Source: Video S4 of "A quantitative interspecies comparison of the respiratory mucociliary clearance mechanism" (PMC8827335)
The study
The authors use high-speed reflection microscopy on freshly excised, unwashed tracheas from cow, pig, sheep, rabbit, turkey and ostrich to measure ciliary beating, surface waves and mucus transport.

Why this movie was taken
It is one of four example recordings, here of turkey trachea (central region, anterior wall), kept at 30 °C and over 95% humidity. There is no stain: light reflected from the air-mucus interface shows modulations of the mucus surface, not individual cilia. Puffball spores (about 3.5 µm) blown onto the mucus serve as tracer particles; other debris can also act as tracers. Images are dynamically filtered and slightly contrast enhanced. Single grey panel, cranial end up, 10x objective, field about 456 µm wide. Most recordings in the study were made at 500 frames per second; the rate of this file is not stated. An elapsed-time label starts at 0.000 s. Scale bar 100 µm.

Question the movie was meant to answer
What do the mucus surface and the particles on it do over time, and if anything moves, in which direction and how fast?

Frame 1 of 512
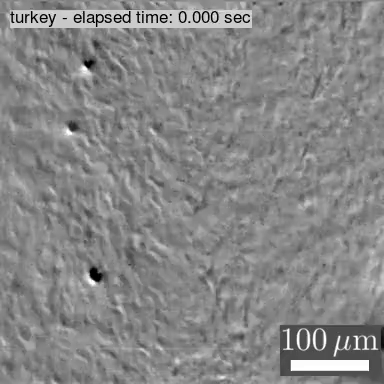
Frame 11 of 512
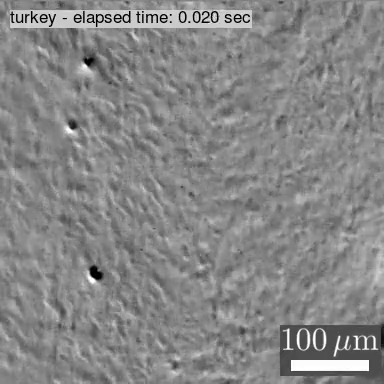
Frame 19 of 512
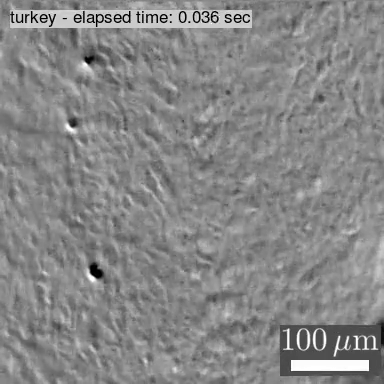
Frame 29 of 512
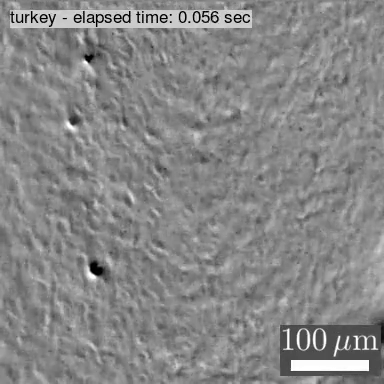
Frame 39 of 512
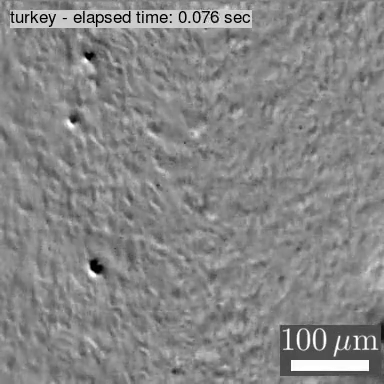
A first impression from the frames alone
A fixed arc of wave orientation lies over tissue that carries mucus almost straight. Ridges slope in opposite directions on the two sides and flatten between them, and this layout is still present in the last frames after more than 100 µm of transport. The pattern is therefore tied to the tissue, not the mucus. On the particle side the waves lean about 30-45° toward mid-field, yet the particles there deviate only about 4-6° from straight cranial. Local wave direction and local transport direction are largely decoupled, probably because cohesive mucus averages forces over hundreds of micrometres. The fixed arc could reflect turned ciliary axes, tissue curvature or an oblique wave angle relative to the stroke.

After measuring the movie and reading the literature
Slanted mucus ripples are mostly a lighting effect
Ripples on turkey windpipe mucus seem to slope opposite ways on the two sides of the picture, but most of that slope probably comes from which ripple directions the reflected light shows best at each place, leaving at most a modest wave tilt on one side.

What could not be tested comes first. Nobody tilted or rotated the sample, so the optical cause is inferred, and no tracer was measured in the middle or right of the field. One result goes against a purely optical reading: a modest wave tilt survives correction on the left.

Cilia drive windpipe mucus toward the throat, and their coordinated beating ripples its surface. The first reader saw ripples slanting opposite ways across this turkey field while particles moved almost straight, and inferred that local wave and transport directions are decoupled. The picture is as described: ridge normals lean about +50° on the left and -30 to -70° over most of the right, with little change over time, and 3 of 3 left particles travel 4-6° from cranial. Its persistence does not tie it to tissue, because it varies across the direction in which mucus moves.

The recording shows reflected light, hence slope. If light shows slope best along one axis, ripples at right angles vanish, leaving two weak directions 180° apart. On the left they lie at -50° and 130-140°; waves simply turned would leave one. In 3 of 3 left particles the shading lies along 36-47°, close to the ridge normals.

Fitting contrast axis and wave direction together, over 8 tiles per region and three bands, the contrast axis swings from about +45° to -28 to -43°, while waves are at +19 to +28° left, -1 to +4° middle and -8 to +1° right. Synthetic movies support the fit within about 9°. So most of the chevron goes, but 22 of 24 left fits exceed the particles' angle, and single tiles scatter from 3 to 57°.

Of three other movies, all have fixed, position-dependent ridge slopes, but only sheep resembles turkey. The cow separates the two quantities: ridges swing from -40 to +30°, fitted waves stay at +50 to +67°, and the one tracked particle moves at 57°. Sheep agrees in part: tracers go at 5°, yet left waves at beat frequency still fit +26°. Pig fits are unstable and decide nothing. Mucus-frame averaging was not specific.

The source plots one wave vector per recording, near transport direction, and shows the chevron in Fig. 2 without remark in its caption. In this movie, and clearly in one other, ridge slope is not a safe compass for wave direction. Strong decoupling of waves from transport is not supported; a small one-sided tilt is possible.

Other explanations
Real turning to about +45/-45° with force averaging by cohesive mucus: about 7%. For: apparent propagation turns. Against: paired nulls, particle shading, right-flank waves within about 11° of cranial after correction, cow dissociation.
Mixture, a real left-side tilt of about 13-34° exaggerated by contrast: about 35%, compatible with the main explanation. For: 22 of 24 left tile-band fits exceed the particles' 6.2°, and the right flank, treated the same way, gives near 0°. Against: no tilt in the 2-6 Hz band beyond 7°, fit error up to about 9° in synthetics, unmeasured contrast law (a sharper law than cos² would bias the left fit).
Real V-shaped texture in mucus: about 10%. For: mucus-frame texture shows it. Against: wrong-velocity controls show opposed slopes too, so that test is not specific; particles are shaded along the same axis.
Compression or display filtering: under 5%; compression probably pulls high bands toward 0°.
Tissue-fixed or mucus-fixed: not decided by persistence, since the pattern varies across the direction of transport.

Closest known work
Nearest, opened: PMC8827335 (source), same movies; mean wave and transport directions agree, as the corrected result mostly does. Left as new: the warning that ridge slope within a field is not a safe compass, from paired nulls and the cow dissociation; it is a point of method, not new biology.
PMC9940908 (opened, passages): zebrafish nose, stable tissue-scale wave directions that can be rotated from ciliary beat direction; precedent for the reader's idea. Differs: transmission imaging of cilia, no mucus surface.
PMC5799192 (opened, passages): human bronchial cultures, beat orientation correlates on average with mucus flow. Differs: cultures, beats not surface ripples.
PMC7242329: found, not opened. Ryser et al. 2007, the cited method paper, was not found, so whether it already discusses slope contrast is untested. One search on directional shading found no close match.

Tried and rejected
Shift-and-add search for local mucus velocity: many tiles hit the search limit (60, 200 µm/s), apparently dominated by waves, so no mucus map and no transport test in the middle or right. Mucus-frame averaging as separator of waves and texture: wrong-velocity controls, up, down and static, also gave opposed angles, so it is not used as evidence for optics. Sheep particle shading: bright trails flip between halves, probably from the dynamic filter; pig halos weak; both dropped, and tracks on scale-bar lettering ignored. Pig contrast fits not relied on. Cow transport rests on 1 track; the second debris piece was only read by eye.

